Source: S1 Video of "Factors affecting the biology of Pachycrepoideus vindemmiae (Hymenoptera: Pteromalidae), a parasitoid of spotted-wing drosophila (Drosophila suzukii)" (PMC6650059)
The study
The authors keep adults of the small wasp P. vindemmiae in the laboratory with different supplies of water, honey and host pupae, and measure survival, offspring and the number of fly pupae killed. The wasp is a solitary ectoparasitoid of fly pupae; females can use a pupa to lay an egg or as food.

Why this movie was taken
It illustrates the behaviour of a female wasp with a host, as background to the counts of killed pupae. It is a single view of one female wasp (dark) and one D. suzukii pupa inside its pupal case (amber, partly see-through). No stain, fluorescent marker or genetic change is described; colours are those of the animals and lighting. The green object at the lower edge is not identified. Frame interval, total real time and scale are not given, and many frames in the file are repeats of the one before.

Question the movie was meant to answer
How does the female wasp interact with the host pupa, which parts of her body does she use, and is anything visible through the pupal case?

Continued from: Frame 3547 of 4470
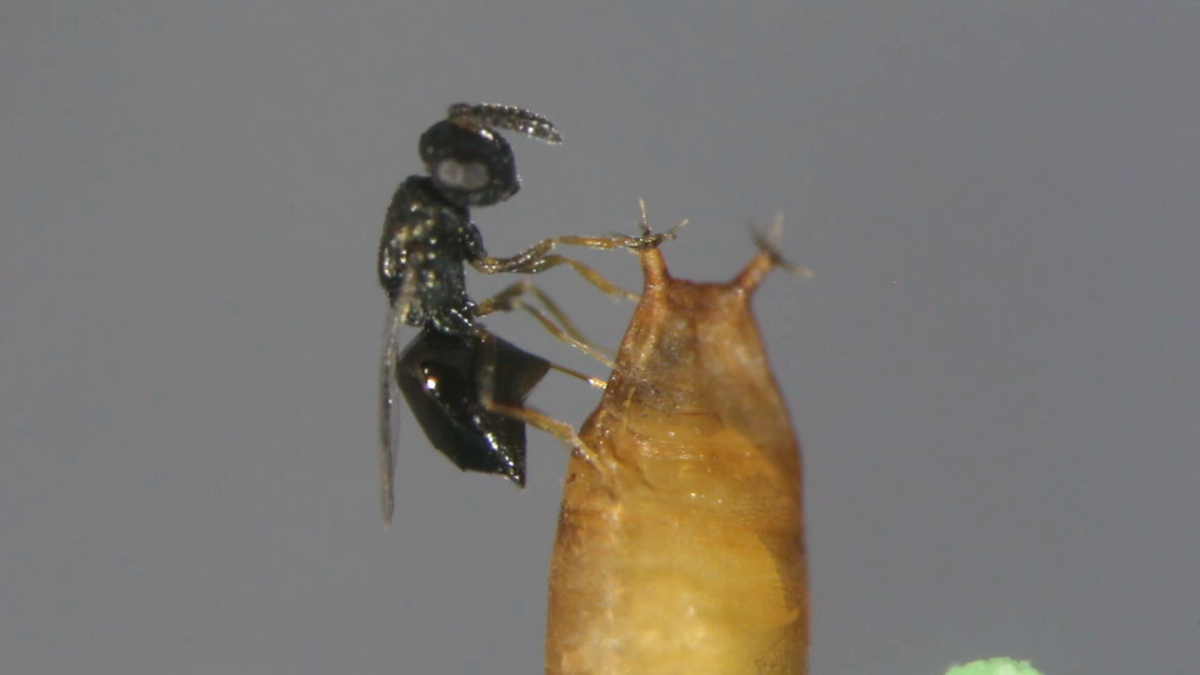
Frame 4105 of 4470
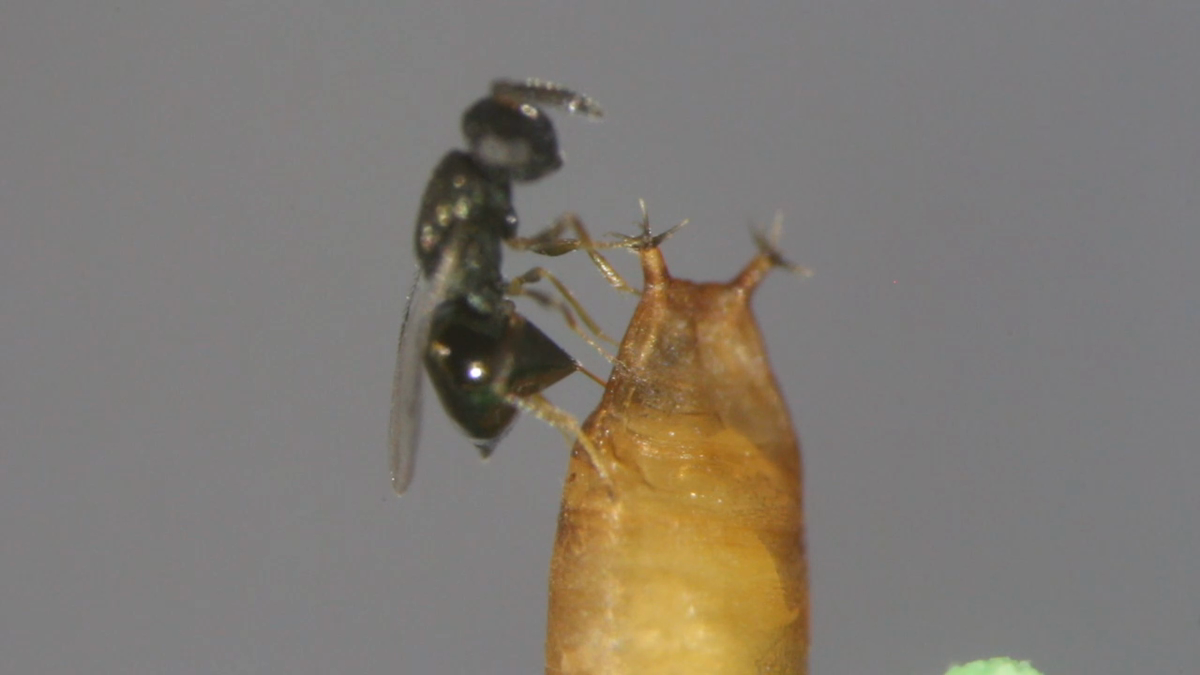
The wasp makes one more shallow thrust in a new direction and then swivels around her largely withdrawn ovipositor, which stays in the same hole. Soon after the start the cone moves in and the dark shaft reappears inside the case, running almost straight across the head-end margin of the pupa instead of down along it. She then draws it out again within a short time, and the margin looks unchanged afterwards.

Her feet keep their holds, but her forelegs bend again, her body moves back toward the host, and her rear abdominal tip swings away from it. The changed views of her wing and abdomen, and her loss of focus while the case stays sharp, suggest she is also twisting around the shaft. Her legs and abdominal muscles probably drive this together. The exposed shaft shortens and lengthens more than once without a long dark line returning inside, so she is probably working near the wall, re-aiming or widening the hole. In *Lariophagus*, up-and-down and probable turning movements also spread the secretion that forms a feeding tube (PMC10408236), but none can be seen here.

The shiny bit near the hole disappears early, and brightness later runs along the shaft, so I now favour a glint over fluid. With no egg, tube or drinking visible, laying and feeding remain unresolved.

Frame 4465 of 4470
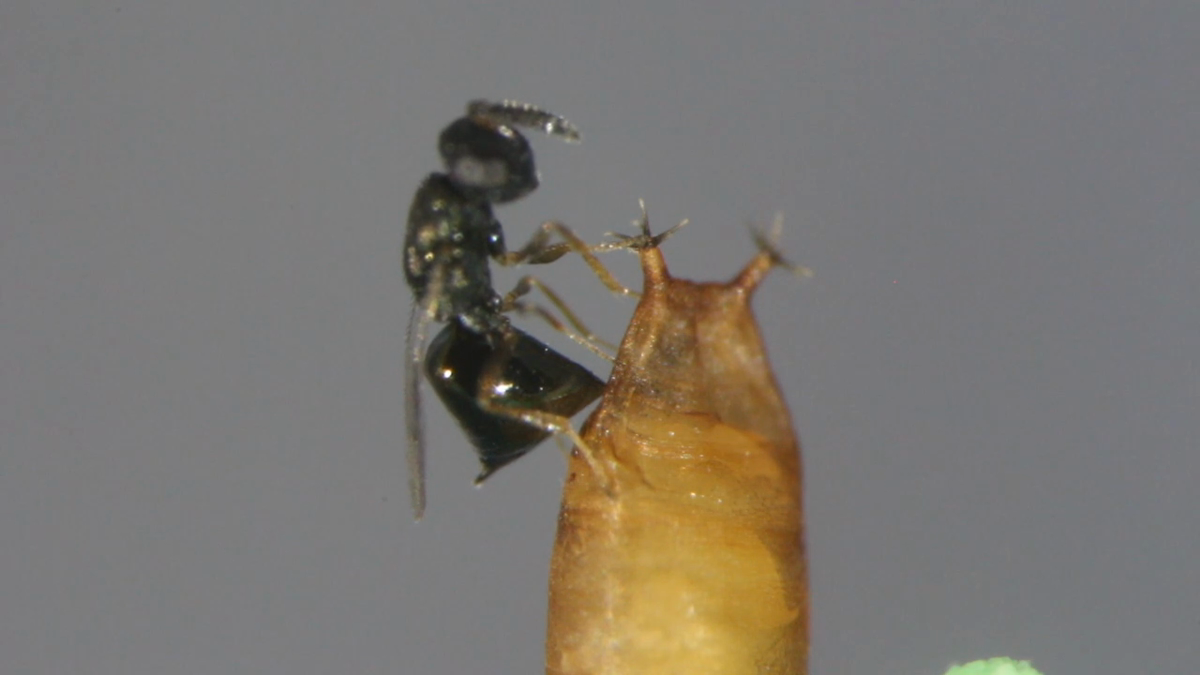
The wasp pushes her ovipositor back into the host through the same entry point, now aiming along the head end of the pupa, and the pupa's margin shifts for the first time. The exposed shaft disappears quickly as the abdominal cone closes onto the case. Meanwhile her head and thorax sink and move back, her feet keep their holds, and her wing turns edge-on, which suggests she is untwisting as her abdomen drives toward the wall.

Inside, the dark shaft reappears at a flat angle across the pupa's head-end margin and then reaches beyond it toward the far side. As it does so, a small bright spot shows briefly where the shaft meets the margin, and the edge of the yellow pupa moves outward into the head-end space by about 2% of the case's width. The edge stays there when the cone next backs off, about half as far as at her fullest withdrawal, and the line disappears; then the cone closes and the shaft enters again. The case itself does not move, so the shaft has probably pushed or deformed the pupa, or released fluid at its surface; the frames do not separate these.

Abdominal muscles probably power these strokes against braced legs. Near the end of the movie she is still engaged, antennae raised. No egg, feeding tube or drinking has been visible, so the frames show repeated ovipositor probing but cannot separate laying from preparation for feeding.

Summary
The female *P. vindemmiae* braces her legs on the puparium and one anterior spiracle. Her abdominal muscles probably push and steer a thin ovipositor through the case toward the fly pupa. Real time is unknown, so times are frame numbers.

The shaft was already inserted at frame 1. By 529 she had closed the abdominal cone onto the wall, made several deep thrusts, swept and bent the shaft, and drawn it back to about three quarters of its deepest reach. From 529 to about 2840 she held on without strokes. During this hold, from about 865, her abdomen tilted by about 18° and the inserted shaft shortened by about a fifth, both settling by about 2200. Between 2850 and 2960 she partly withdrew. By 3140 the cone was back on the wall and until 3330 she again thrust and swept deeply; by 3430 no shaft was visible inside. A brief thrust across the head end of the pupa followed (3657–3713), then swivelling and probable twisting. From about 4210 she probed along the head end again, and from about 4260 the pupal margin there was shifted outward and stayed so. No egg or feeding was seen.

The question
The movie answers much of it. She interacts by repeated ovipositor probing through one hole. Her legs anchor and lever her body, her abdomen moves the ovipositor base, and her antennae stay raised whenever visible. Through the case, the pupa, probably a space at its head end, and the shaft itself are visible: the dark line sweeps, bends, shortens as shaft appears outside, and vanishes on withdrawal, while a fixed mark beside it is a crease. Frames 97–513, 2850–2960 and 3100–3430 show this best. Venom, pupal piercing and egg laying are not shown. In the study's other movie a feeding female has withdrawn her ovipositor and holds her head to the case; this female never does, so feeding does not occur here, though she could be preparing it.

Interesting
1. One hole serves several targets. The shaft first runs down along the pupa and later flat across its head end. In *Lariophagus* the shaft is steered to assess the host and find a laying site (PMC10408236), so she may be surveying. The change of direction is clear; its purpose is a guess. Film many females and map eggs and wounds against shaft direction.

2. The long hold is a slow retreat. Abdominal tilt and shaft shortening follow each other closely, so they are probably one movement. It could bring the tip back to the pupal surface for laying, or accompany venom delivery. Interrupt females early and late in the hold and open each host for an egg.

3. The pupal margin shifts as the shaft passes it near 4260, with a brief bright spot there, and does not return. The shift is clear; whether it is a push, a wound leaking fluid or something released by the wasp is not. Film from two sides until she leaves, then open the case and look for an egg, wound or feeding tube.

